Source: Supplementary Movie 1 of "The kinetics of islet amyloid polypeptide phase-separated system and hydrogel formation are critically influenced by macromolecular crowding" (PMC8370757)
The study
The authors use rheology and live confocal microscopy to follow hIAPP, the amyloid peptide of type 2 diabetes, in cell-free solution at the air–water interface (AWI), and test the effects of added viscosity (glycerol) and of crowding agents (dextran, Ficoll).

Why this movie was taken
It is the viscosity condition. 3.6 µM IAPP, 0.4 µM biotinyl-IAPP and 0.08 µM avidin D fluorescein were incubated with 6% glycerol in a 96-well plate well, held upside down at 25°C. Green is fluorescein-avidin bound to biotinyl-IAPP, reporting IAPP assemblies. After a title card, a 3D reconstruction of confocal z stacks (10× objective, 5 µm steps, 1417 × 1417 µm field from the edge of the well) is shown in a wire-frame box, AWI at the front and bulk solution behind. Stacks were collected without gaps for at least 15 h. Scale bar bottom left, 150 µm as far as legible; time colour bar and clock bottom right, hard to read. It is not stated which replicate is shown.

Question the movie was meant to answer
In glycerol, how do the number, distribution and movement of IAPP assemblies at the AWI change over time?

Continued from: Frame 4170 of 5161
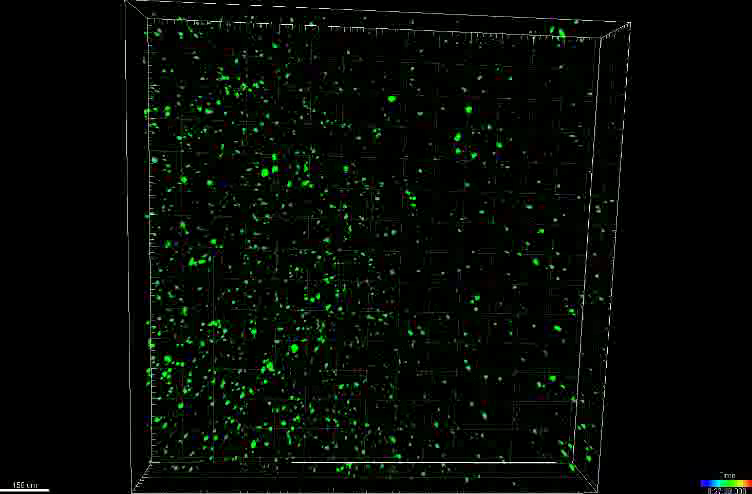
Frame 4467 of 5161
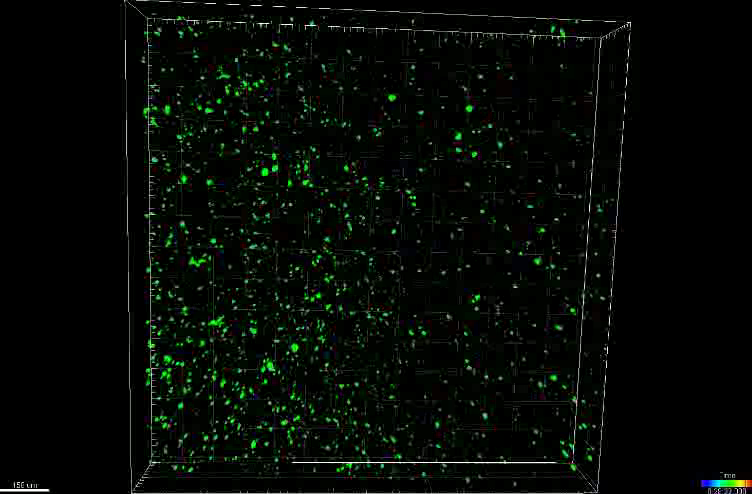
Two things happen to the IAPP layer: it takes up another delivered body, and for the first time since the early drift faded it deforms slightly. Midway, a body is caught near the crowded edge, and nine frames later, about 90 µm on, it has docked beside an elongated focus and lies there as a broader, brighter assembly that does not visibly merge. A second focus near that edge brightens abruptly, as a smaller docking or a shift in depth would look.

Shortly afterwards the landmarks in the sparse third shift sideways by nearly 3 µm while those on the crowded side do not, and the whole layer then moves about 2 µm in another direction. A stage jolt would have moved both sides equally, so the interface probably tilted, changed shape or stretched a little. Detectable foci in the sparse third stop declining and increase by about a tenth, which fits part of the layer returning into the imaged depth better than a burst of nucleation. Some of the earlier fading there was therefore probably apparent loss.

A few small foci elsewhere still dim without a neighbour enlarging. Large assemblies stay unfused, and their spacing recovers to within a few micrometres.

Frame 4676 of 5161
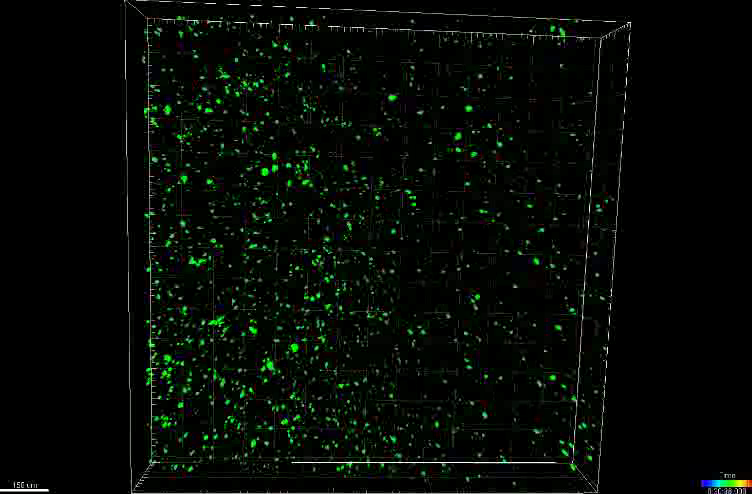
The IAPP layer is still gaining assemblies without reorganising. Detectable foci rise by about 3–6% in each part of the field, including the sparse third, and labelled signal rises similarly. Near the crowded edge several close foci become more distinct from about midway and stay so, with no neighbour seen moving in, which fits local capture of labelled peptide or small clusters. Because the gain now includes the sparse side, and the layer as a whole shifts by another 1–2 µm, part of it probably reflects a small change in depth rather than new material.

No new large body lands. The late arrivals keep their places, and the docked pair stays irregular and unmerged. The triplet and other landmarks hold their spacing without fusing or enlarging. Even where foci are most closely packed, crowding does not lead to coalescence. That again favours slowly relaxing or pinned assemblies, while leaving their gel-like or solid nature untested. A few foci in the middle weaken without an adjacent assembly clearly gaining material.

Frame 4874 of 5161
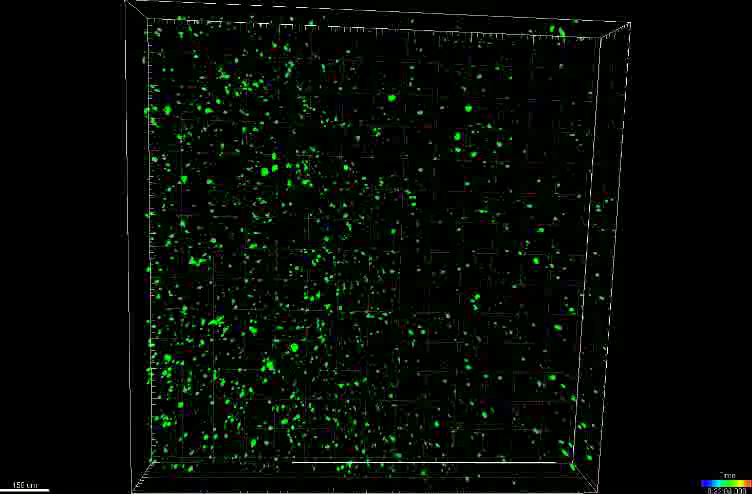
A large IAPP assembly is carried across the field and captured. Late in the interval a bright body enters view on the crowded side and travels along it for more than 900 µm, covering about 400, 310, 140, 85 and finally under 20 µm in successive nine-frame steps. It stops near the far end of the field against a small existing focus, as an elongated body about 50 µm long that swings around that contact during its first views. Steady slowing and then pivoting suggest flow that weakens toward the layer, first attachment at one end, and a body that bends or turns as a whole. It is neither a freely spreading droplet nor a product of local growth. Its path past dozens of unmoved assemblies shows that those are held while the liquid moves. Small foci in the middle also increase slightly. The triplet and the docked pair keep their spacing and outlines.

The clock advances from about 30.5 to 32 minutes, in even whole-second ticks. If that is real time, the body moved at up to about 100 µm per second; if the ticks count stacks in a recording of at least 15 h, at a few micrometres per second. Convection or drainage in the well could supply the slower speed more easily, but the movie does not settle the scale.

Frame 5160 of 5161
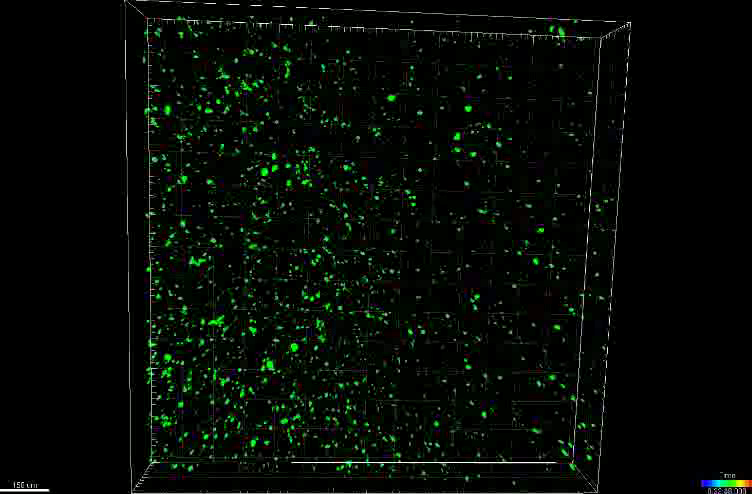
The IAPP layer ends the movie still slowly gaining small foci, about 3% on the crowded side and in the middle here. The elongated arrival turns a little further, becomes straighter and more compact, and stays attached. The triplet, the docked pair and the other late arrivals keep their positions, no further large body lands, and even in the most crowded region I see no fusion.

Across the movie, assemblies become more numerous mainly on the crowded side and in the middle. Some are seen gliding in, slowing and stopping; others appear gradually in place. The sparse third filled early, thinned slowly and ended near its earlier number. This favours delivery by flow, capture and very slow exchange afterwards, with landed bodies held by an interfacial film or attachment. In other work, 4 µM IAPP forms an elastic layer at this interface within about half an hour [PMC4989184].

The clock stops near 34 minutes, but its marker has crossed almost the whole time bar and it ticks evenly, so the movie may cover the full recording of at least 15 h with the clock counting stacks. Without a glycerol-free comparison, glycerol's contribution is unresolved, and fluorescein-avidin cannot show whether the assemblies are liquid, gel or amyloid.

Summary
Human IAPP gathers into micrometre-scale assemblies, reported by fluorescein-avidin on biotinyl-IAPP. About half a dozen brighter foci and a few dozen specks at the start (frame 67) become several hundred by frame 716, and many of these are carried in: bodies glide sideways, slow and stop. The layer drifts about 50 µm early, then almost stops by frame 2036. Foci keep accumulating to the end on one side and in the middle. Larger bodies also arrive, several seen in flight; the clearest crosses more than 900 µm, slows, docks and pivots into place (4816–4861).

Close neighbours never visibly fuse, and large assemblies barely grow. Material is therefore probably delivered by flow, with local nucleation or growth adding some, and then held by an unseen surface film or attachment. In other work, 4 µM IAPP forms an elastic layer at this interface within about half an hour [PMC4989184]. Whether these assemblies are liquid, gel or amyloid remains untested.

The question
In glycerol, assemblies at or near the AWI increase in number, fastest early (67–925), then mainly on one side and in the middle, with a lull around 2641–3048. From 925 to the end, detectable foci rise about 2.6-fold in the crowded third and twofold in the middle, while the sparse third dips by about a sixth (4170) and recovers. Movement is of two kinds: landed assemblies keep their spacing to within a few micrometres, while free ones cross tens to hundreds of micrometres before capture, across the field early and mostly along the crowded side later.

The movie answers the question partly. Trends, positions and arrivals are clear, but exact counts are not, and the nearly face-on view does not separate the AWI from nearby bulk. Time is uncertain: the clock ends near 34 minutes, yet it ticks evenly and its marker fills the bar, so it may count stacks in a recording of at least 15 h. Glycerol's effect cannot be judged without a matched comparison.

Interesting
1. Assemblies arrive by flow and are captured (roughly 262–712, 1171–1189, 2593–2602, 3088–3097, 4816–4861). I am confident of the movement, less so of its cause: convection, drainage or settling along a curved meniscus. Tracer beads in the bulk and a sealed, temperature-controlled well would separate these.

2. The distribution becomes lopsided. The crowded side gains most, while the sparse side fades slowly and partly returns after the layer deforms by nearly 3 µm (4321–4393). Uneven delivery explains the first; a tilting or reshaping interface leaving the imaged depth may explain the second. Mapping the interface by reflection and counting by depth would test this.

3. Landed bodies do not merge. The triplet stays three, a newcomer docked beside an older assembly stays separate (3592 onward), and an elongated arrival stays elongated. This suggests slowly relaxing or pinned material, with moderate confidence. Photobleaching recovery, interfacial microrheology, thioflavin T and controls with less avidin or directly labelled IAPP would test material state, film stiffness, amyloid content and avidin cross-linking.

